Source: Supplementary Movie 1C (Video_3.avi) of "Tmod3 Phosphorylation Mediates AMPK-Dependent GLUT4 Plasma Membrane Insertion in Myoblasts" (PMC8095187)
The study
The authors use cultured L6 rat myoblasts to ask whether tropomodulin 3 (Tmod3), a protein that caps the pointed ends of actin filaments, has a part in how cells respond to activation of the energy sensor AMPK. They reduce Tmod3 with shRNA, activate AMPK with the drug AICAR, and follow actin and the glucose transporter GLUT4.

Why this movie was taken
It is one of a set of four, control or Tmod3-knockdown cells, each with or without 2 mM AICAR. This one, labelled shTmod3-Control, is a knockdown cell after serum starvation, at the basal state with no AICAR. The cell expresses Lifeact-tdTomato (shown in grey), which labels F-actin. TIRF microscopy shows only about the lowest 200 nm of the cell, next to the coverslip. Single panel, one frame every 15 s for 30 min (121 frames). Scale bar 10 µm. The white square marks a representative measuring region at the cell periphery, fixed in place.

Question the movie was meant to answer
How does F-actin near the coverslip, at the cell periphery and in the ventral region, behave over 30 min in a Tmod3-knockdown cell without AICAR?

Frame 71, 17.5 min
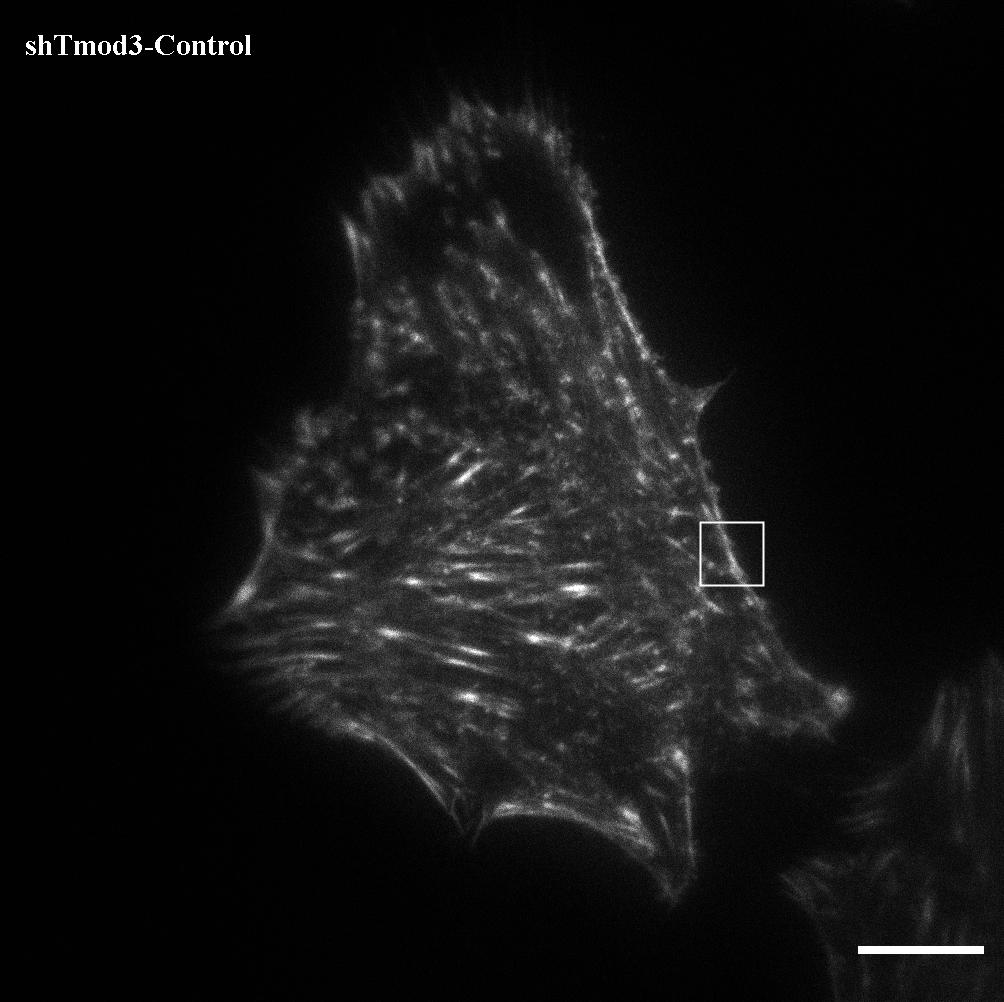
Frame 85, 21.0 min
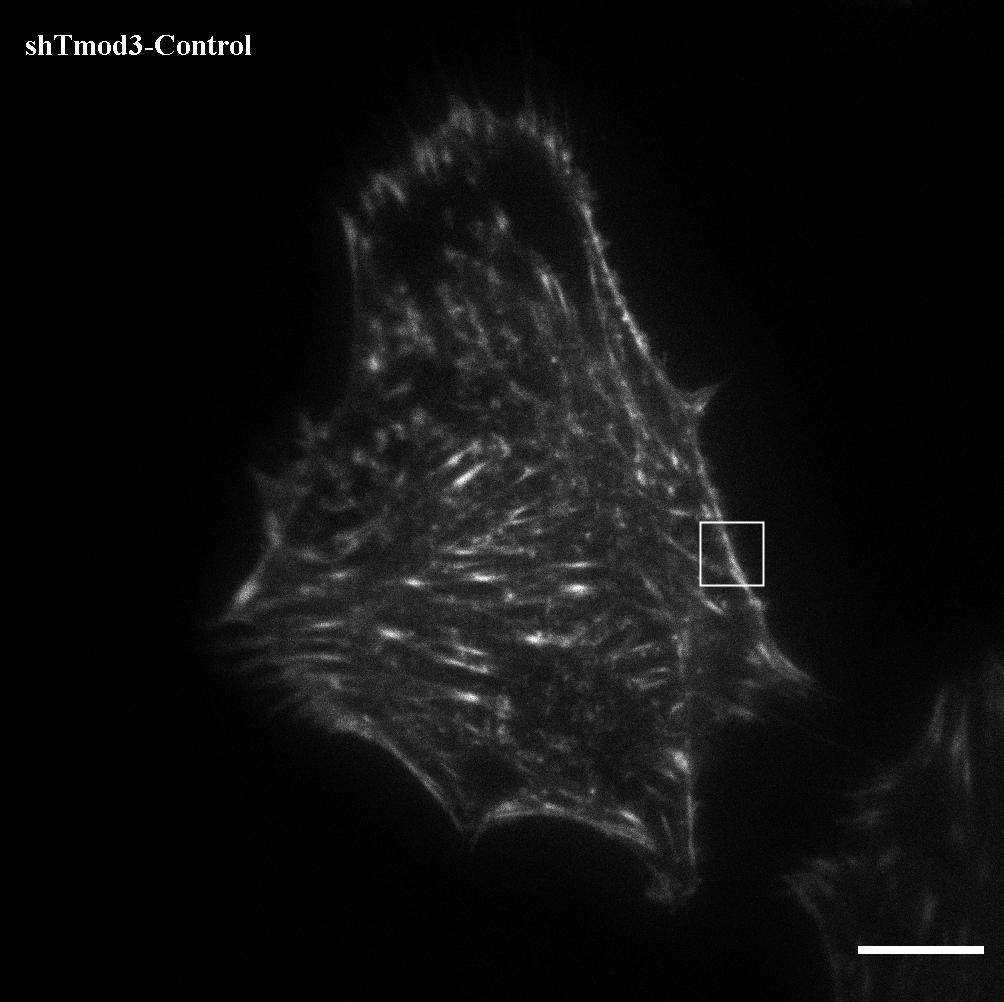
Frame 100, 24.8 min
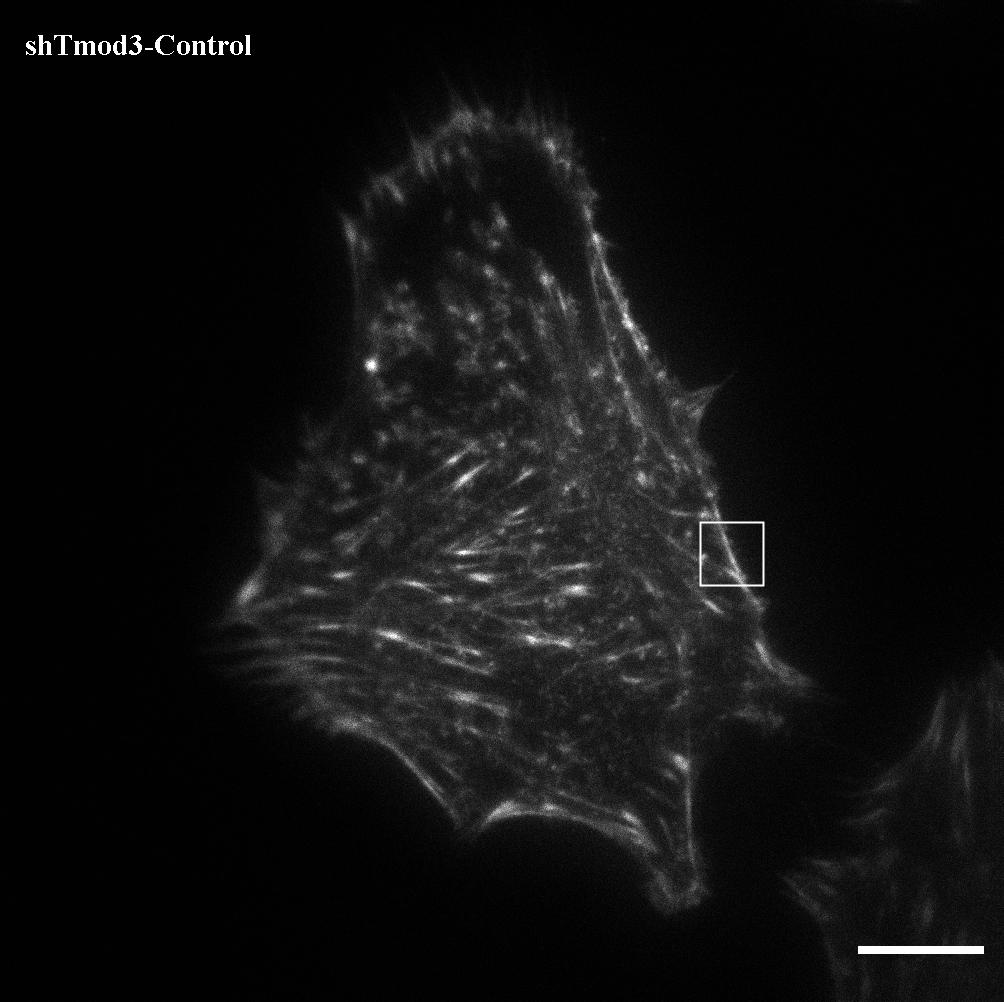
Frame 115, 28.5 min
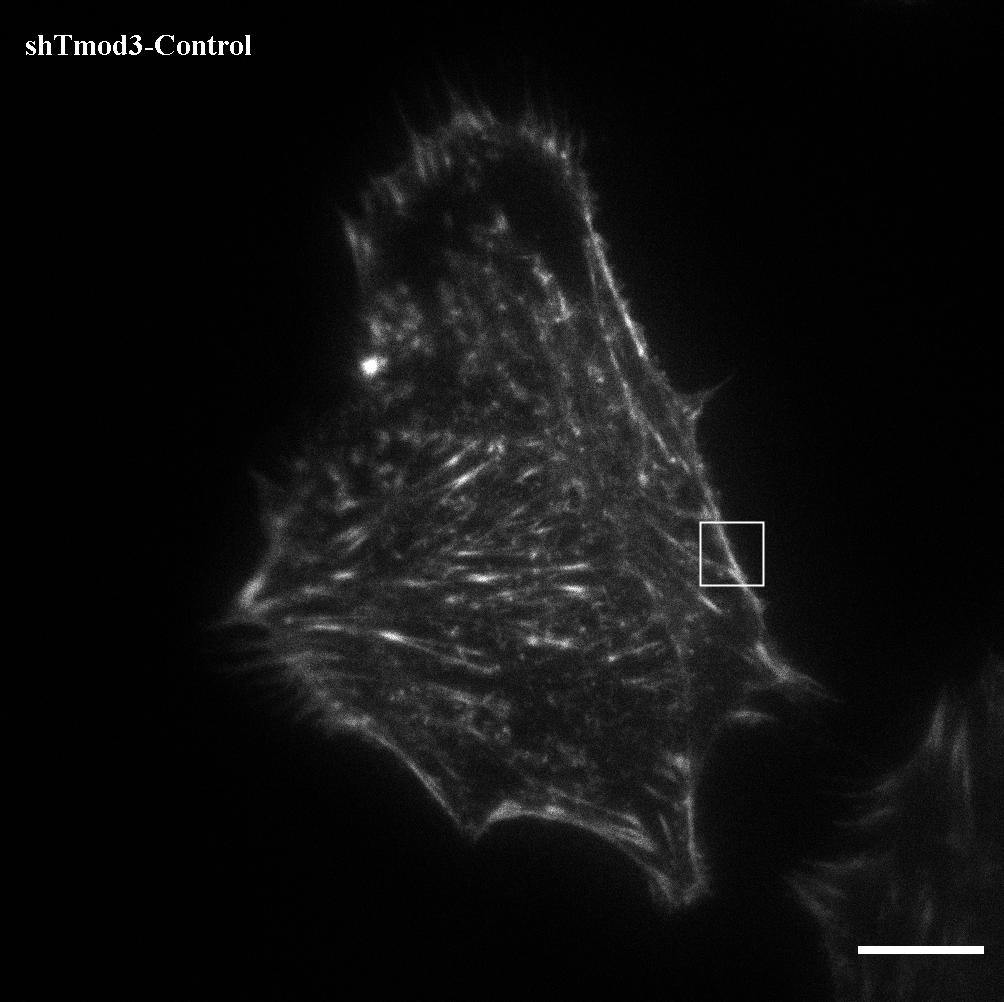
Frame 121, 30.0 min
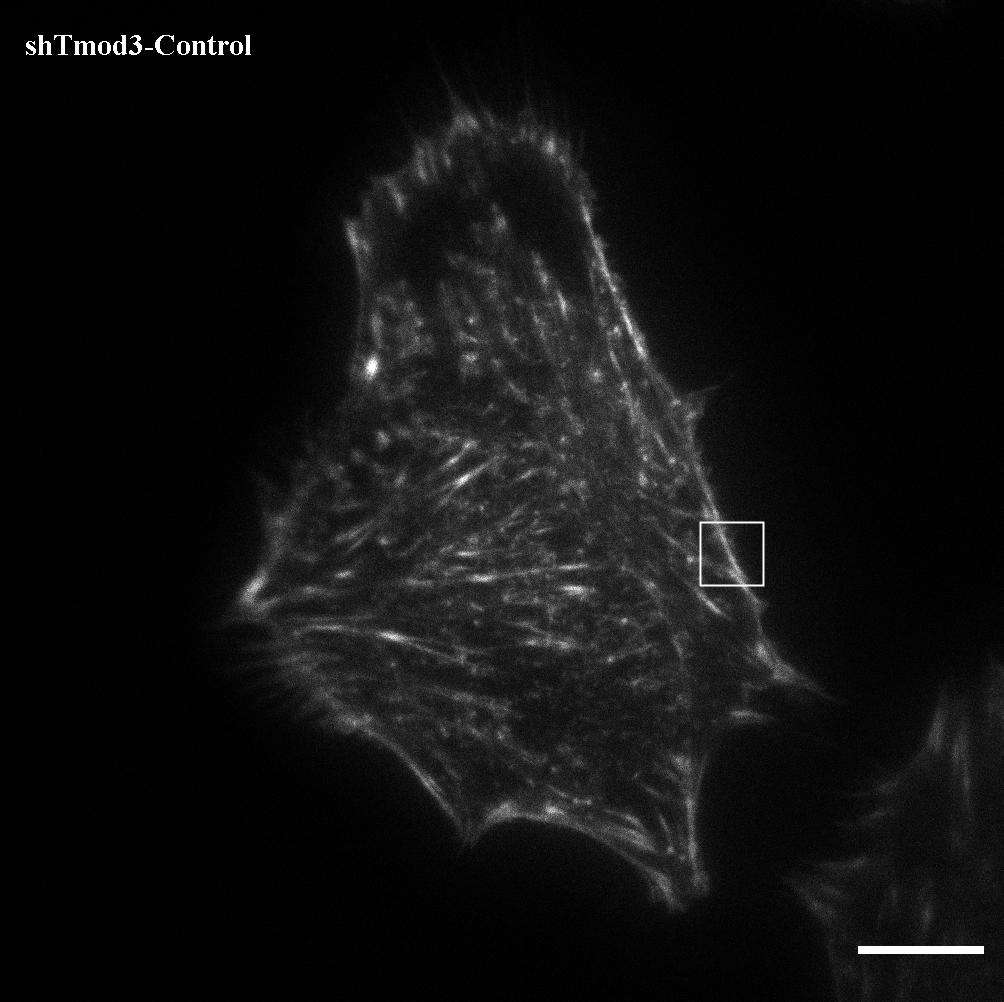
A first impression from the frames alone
A single F-actin focus forms at a fixed margin site, grows for about 8 min, then elongates along a new edge bundle. Frames: a punctum is visible from about 20.5 min. It becomes compact by 23 min and outshines other actin structures by about 25.5-28.5 min while the rest of the cell dims. It stays in place, gains a shoulder, then narrows and elongates at 29-30 min as a thin edge bundle appears beside it. It forms only once the lobe margin below has receded, so it sits at the bend of a newly straightened edge. Knowledge: endocytic actin patches usually last well under a few minutes, whereas podosomes, adhesions and aggregates last longer. Inference: it may be a new tension anchor that nucleates actin and is then stretched into the edge cable. A link to free pointed ends after Tmod3 loss is possible but untested.

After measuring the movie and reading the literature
One actin spot brightens near a cell edge
In one muscle precursor cell with reduced Tmod3, a single round spot of actin just inside the cell edge brightened at least about sixfold over nine minutes without drifting, then became dimmer and oval in the last three frames; no equally bright round spot was found in five other movies of the same paper.

No test that would identify this structure is available: there is one actin channel, no adhesion or podosome marker, no membrane channel, no FRAP and no inhibitor. What follows is one focus in one cell, in 1 of 6 movies examined.

Near the left side of this Tmod3-knockdown myoblast a dim actin patch is present from at least 12.5 min. At about 19.8 min it becomes a compact dot, holds for 2-3 min, then climbs from about 22.5 min to a peak at 28.5 min. Its signal reaches at least about six times that of the earlier patch; the core is clipped at the display maximum. The cell interior dims over the same period, so exposure or focus does not explain the rise. From about 24 min it is the brightest spot in the cell, and it stays put within about 0.3 µm.

Several measurements go against the first description. The focus lies 1-2 µm inside the edge. It grew from an existing patch. The lower lobe began to recede before it appeared, but recession nearest the focus overlaps its growth and the adjacent edge barely moved, giving little support to retraction as trigger. A faint edge line was visible around frames 70-90 and the filament that meets the focus was traceable at frame 110. The oval shape is limited to the last 3-4 frames, when both widths fall and about a quarter of the signal is lost: thinning or disassembly rather than measured stretching.

In five other movies a detector for round, newly grown, persistent spots found no equal (0 of 5), but it returned 13 weaker hits, so dim round spots are ordinary and only the brightness stands out. Of three hits inspected, those in scrambled-AICAR and WT-rescue cells are adhesion-linked bundle ends at concave corners, and one in S25A is a small dot beside fine bundles. The other knockdown movie had no counterpart, so nothing here points to Tmod3.

The most economical explanation is a podosome-like actin core. Shape, fixed position and minutes-long growth fit; phorbol-stimulated myoblasts form peripheral actin podosomes and podosomes last minutes. Being solitary, unstimulated and large counts against it. An adhesion-linked node is the main rival, and a fold, bleb or aggregate entering the TIRF field is not excluded.

Figure 5 and Supplementary Figure 5 plot mean intensity only, and the passages read mention no foci. The focus is real and apparently unreported, but it is a single event most likely of a known kind.

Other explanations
(a) Adhesion-linked actin node or end of a bundle under tension, about 30%. For: a filament meets it from above, the late oval lies roughly along that filament, and adhesion-linked bundle ends at concave corners brighten over many minutes in Scr-AICAR and WT-Control. Against: those are streaks, this one is round for most of its life; its long axis did not grow at the end. (b) Aggregate, membrane fold, small bleb/ruffle or actin-coated vacuole entering the TIRF field, about 22%. For: a single TIRF channel cannot separate assembly from approach; halo and small outward cap at frames 113-121. Against: fixed for about 10 min and grown from an F-actin patch. (c) Camera, focus or display artefact, below 3%: the rest of the cell dims while it rises and no frames repeat. (d) Tmod3 loss as cause could overlap with any of these; untested, and absent from the other knockdown movie opened (1 of 2), so given about 5%.

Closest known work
Nearest: PMC2572840 (opened by search terms): mouse myoblasts with GFP-actin at 30 s intervals show dense, transient peripheral actin puncta identified as podosomes. Same: myoblast, dot-like peripheral F-actin, transient. Differs: induced by PDBu, many per cell, markers shown. What is left as new: one unstimulated example in a Tmod3-knockdown L6 cell, without markers, and its oval final frames.
PMC8130409 (opened by search terms): review; podosomes last minutes, invadopodia over 1 h, dot-like invadopodia 0.5-1 µm. Nothing on Tmod3 in the passages read.
PMC5708734 (opened by search terms): Lifeact cortical actin clusters that recruit podosomal proteins; differ in being below about 0.6 µm, mobile and tracked for tens of seconds.
PMC4714978 (opening of abstract only): arcs fuse into tension-bearing ventral stress fibres linked to focal adhesions; relevant to rival (a), no round focus described there.
PMC4931587 and PMC9238189 (openings of abstracts only): Tmod3 in oocytes and in cancer cells; neither opening describes such a focus.

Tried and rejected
Global brightness or focus change: the interior dims while the focus rises. Repeated frames: none. Drift: about 0.3 µm. Equally bright round focus in other movies: none in five, although 13 weaker hits pass the shape and time criteria. Knockdown link: not supported, 1 of 2 knockdown movies. Sustained elongation: limited to the last 3-4 frames, without lengthening. Absolute late intensity and width: not usable because of clipping.

